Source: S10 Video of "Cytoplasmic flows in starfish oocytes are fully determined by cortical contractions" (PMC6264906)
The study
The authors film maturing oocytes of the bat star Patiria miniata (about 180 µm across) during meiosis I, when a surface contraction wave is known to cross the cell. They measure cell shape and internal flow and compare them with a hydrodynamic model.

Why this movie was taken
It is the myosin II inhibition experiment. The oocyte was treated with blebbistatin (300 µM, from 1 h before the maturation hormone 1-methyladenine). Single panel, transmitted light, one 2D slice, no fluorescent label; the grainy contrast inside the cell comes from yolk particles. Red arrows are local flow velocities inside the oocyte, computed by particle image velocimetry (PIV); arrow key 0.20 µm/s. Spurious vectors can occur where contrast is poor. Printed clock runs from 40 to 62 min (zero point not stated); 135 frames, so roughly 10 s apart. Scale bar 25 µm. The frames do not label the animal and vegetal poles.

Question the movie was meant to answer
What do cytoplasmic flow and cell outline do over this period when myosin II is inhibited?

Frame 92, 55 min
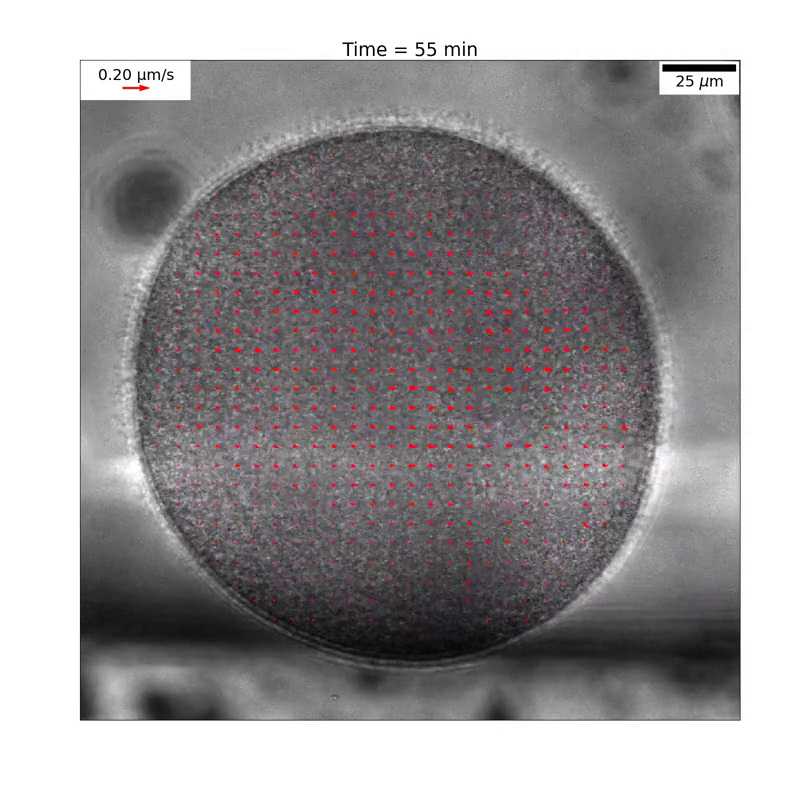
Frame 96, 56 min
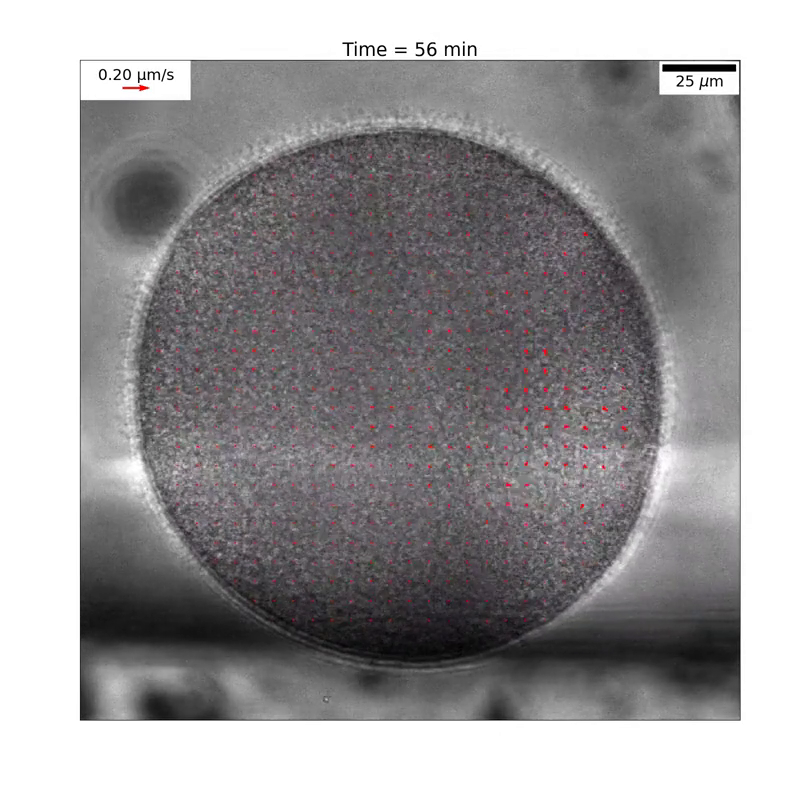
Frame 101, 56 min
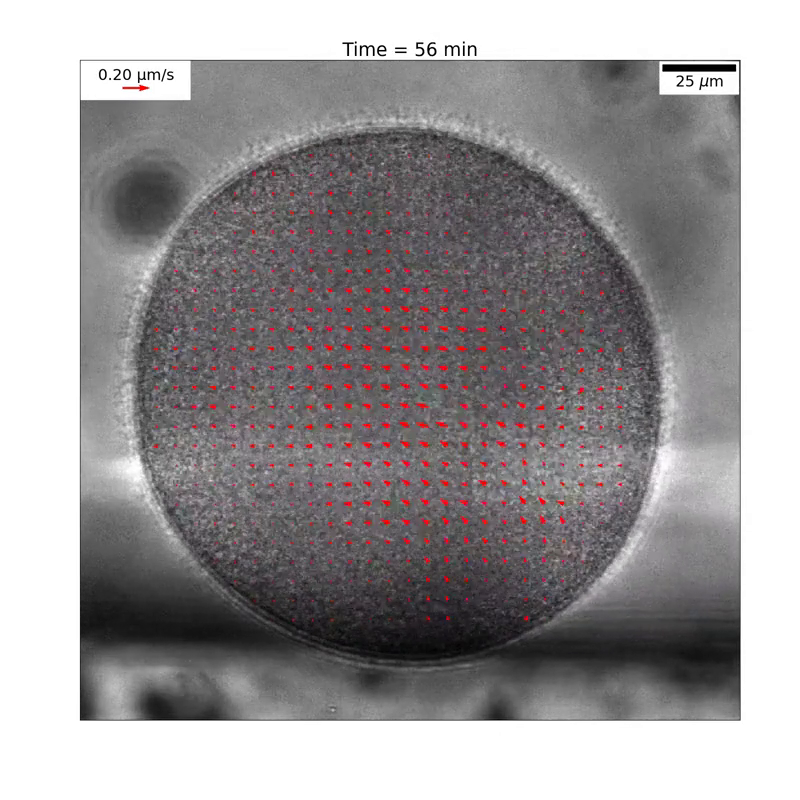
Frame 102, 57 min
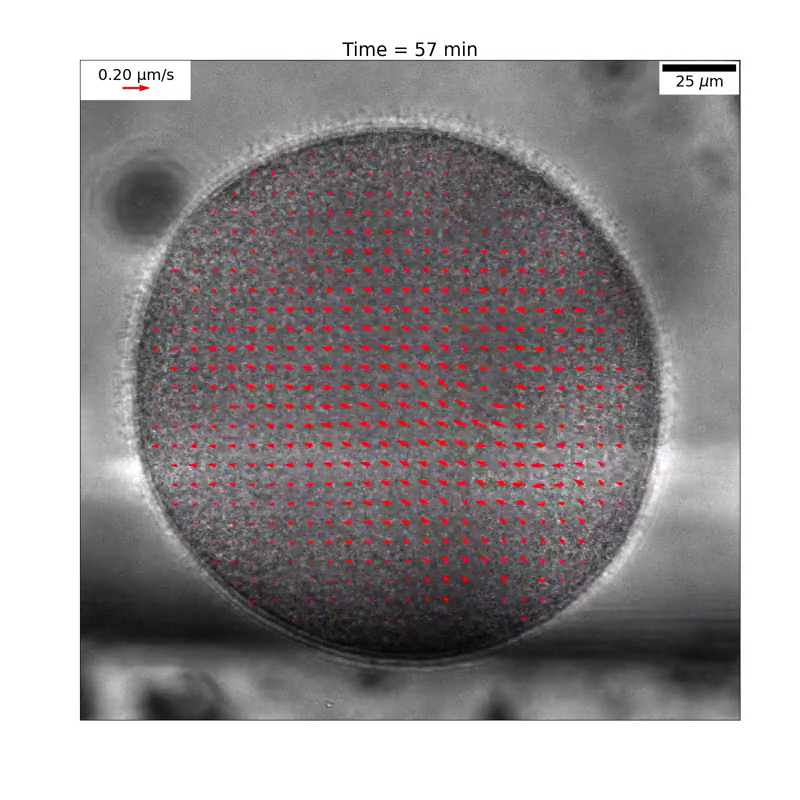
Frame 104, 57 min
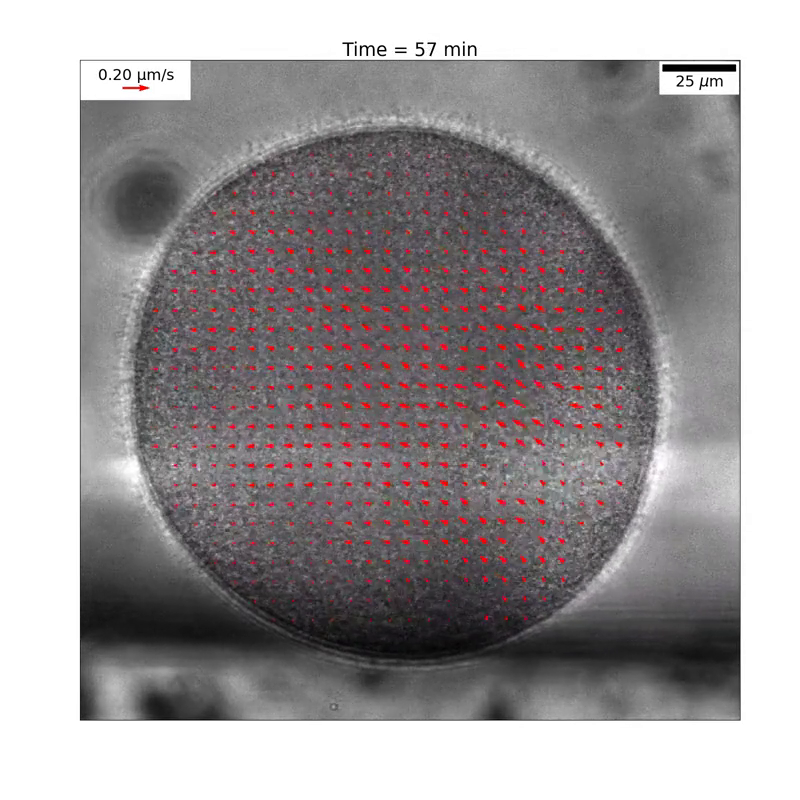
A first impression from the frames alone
A weak two-phase squeeze with a flow reversal survives blebbistatin. Frames: after about 14 quiet minutes, yolk moves toward the flicker-prone cortex at up to about 0.05 µm/s in the core as the far margin draws in by about 2 µm. The flow pauses near 56 min, then reverses at about 0.06 µm/s as the flicker-prone margin comes in by up to about 3 µm. Established: the starfish contraction wave runs from the vegetal to the animal pole, and blebbistatin blocks myosin II force production. Inference: the order matches a strongly weakened wave, which would mean inhibition reduced the force but left the upstream timing intact. Incompletely inhibited myosin II is the simplest source. A Rho-driven change in cortical actin that needs no motor is a less ordinary alternative. Two unrelated local squeezes also remain possible, because travel along the flanks is not resolved.

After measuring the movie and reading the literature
Weakened contraction wave still reverses flow under blebbistatin
In both drug-treated starfish egg cells filmed, a faint contraction still pushed the cell contents one way and then back; the paper already reports a weakened wave, and in the one cell with a clock the two pushes came closer together than in two untreated cells.

In untreated starfish oocytes a band of contraction runs from vegetal to animal pole late in meiosis I, driving yolk toward the animal pole and then back (source text, Fig 6 [18, 22]). Does this survive in the blebbistatin-treated oocyte of S10?

Limits first. There is no solvent, dose or hormone-free control and no myosin or Rho reporter in treated cells, so cause is untested. The test for a smooth travelling band was not significant [28], and the curvature map shows fixed bands [25].

The reversal itself is there. PIV with printed arrows masked shows a quiet core, then rightward flow peaking at 53 nm/s near 55.3 min, a crossing near 55.9 min and leftward flow peaking at 93 nm/s near 56.7 min [28]. Background moves at most about 0.3 um [7]. The left margin moves in 2.2 um and recovers; the right margin moves out 1.4 um, then in 2.85 um [10]. Most of this is the whole oocyte shifting, with about 0.5-1 um of true shape change [25], but the core moves about 2.5 times faster than flanks and outline [28]. Both flanks narrow at the equator at frames 96-99, between the two polar events [28].

Fig 8E appears by eye to be this oocyte, mirrored and turned, with its polar body on S10's right side [21]. The order is therefore vegetal then animal. S9, apparently a different treated cell despite the caption, shows the same reversal toward and away from its polar-body side, with core flow over four times flank flow [34, 35, 38]. So 2 of 2 treated oocytes reverse, as do 2 of 2 untreated ones [34, 38]. S10 peak flow is 3-4 fold below S3 [28, 34]; Fig 8D reports about 2.2-fold for maxima [17].

The best explanation is a weakened surface contraction wave. Incomplete myosin II inhibition is its simplest source, by inference. Motor-independent actin is not excluded, but Rok inhibition blocks contraction while RhoA still crosses the cell [23, 31].

The claim that timing is intact does not hold up: flow peaks are 1.5-1.6 min apart in S10, 2.7-2.8 min in S3/S4 and 3.4 min in S7 [28, 34, 38]. With one clocked treated cell this is a lead only.

The paper already says blebbistatin weakens wave and flow, captions S10 accordingly and plots the reduced maxima [13, 17]; Bischof 2017 reports the drug nearly preventing contraction [23]. The finding is real but ordinary. The open test is to time flow peaks in many treated and solvent-treated siblings at one temperature.

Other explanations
1. Bodily displacement only (stage, current, neighbour contact): under 5% as sole cause. Background fixed; core about 2.5x flank rim in S10 [7, 28] and over 4x in S9 [38]. But displacement dominates the raw margin numbers [25], and in S9 a neighbouring object moves into the field at about this time [35].

2. PIV noise or arrow artefact: under 2%. Independent PIV gives the same reversal; 98.6% of windows rightward around frame 92 [25].

3. Two unrelated local squeezes: about 12%. For: no significant angle-time order [28], fixed bands in the curvature map [25]. Against: equatorial step on both flanks between the polar events [28], opposed poles, repeat in S9 [34, 38], polar-body side [21].

4. Motor-independent cortical actin under Rho as force source: about 15%. Not testable in this movie. RhoA still crosses the oocyte under Rok inhibition, but contraction is then blocked [23, 31], which argues against it.

5. Polar-body extrusion alone: about 5%. Could add to the late animal-side indentation, cannot give the earlier vegetal-side phase.

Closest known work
PMC6264906 (source; opened, read by search terms): nearest. Residual wave and flow under blebbistatin reported, reversal reported for untreated cells. Left over: the time course in the treated cell.

PMC5636809 (Bischof 2017; opened, read by search terms): starfish oocytes, same dose (300 uM, 1 h); contraction 'almost completely prevented'; wave driven by RhoA/Rok/myosin II under a cdk1 gradient, 42.4 +/- 7.9 um/min, 7 +/- 1.5 min (n=55); RhoA still crosses as a front under Rok inhibition [23, 31]. So upstream signal without contraction is already known. Passages read have no internal flow or residual timing under blebbistatin.

Search results only, not opened: PMC9206115 and PMC8484676 (Rho/actin waves), PMC10866705 (ascidian cortical flow).

What is left as new: only the shorter peak-to-peak gap, in one treated cell.

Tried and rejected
Against my reading: angle-time order on the flanks not significant [28]; curvature map shows fixed bands, not a travelling band [25]; margin motion mostly rigid [25]; my 3-4 fold drop in core flow exceeds the roughly 2.2-fold drop in maximum flow in Fig 8D [17, 34], because core medians and field maxima are different measures; peak gap differs from untreated [38].

Failed or replaced: PIV without arrow masking gives false near-zero values around frames 104-105 [7, 25], replaced by masked correlation [28]. PIV on S4 failed because of arrows [11], replaced by S3 [34]. Reading radii from the S3 plot failed [29], so there is no untreated outline-timing comparison. S9 outline tracking has bad sectors at 60, 180 and 270 deg [16]. Long-lag S9 PIV was too noisy [11], redone [34, 38]. S6 core flow shows toward-then-away (peaks near frames 145 and 385) but has no clock [38].

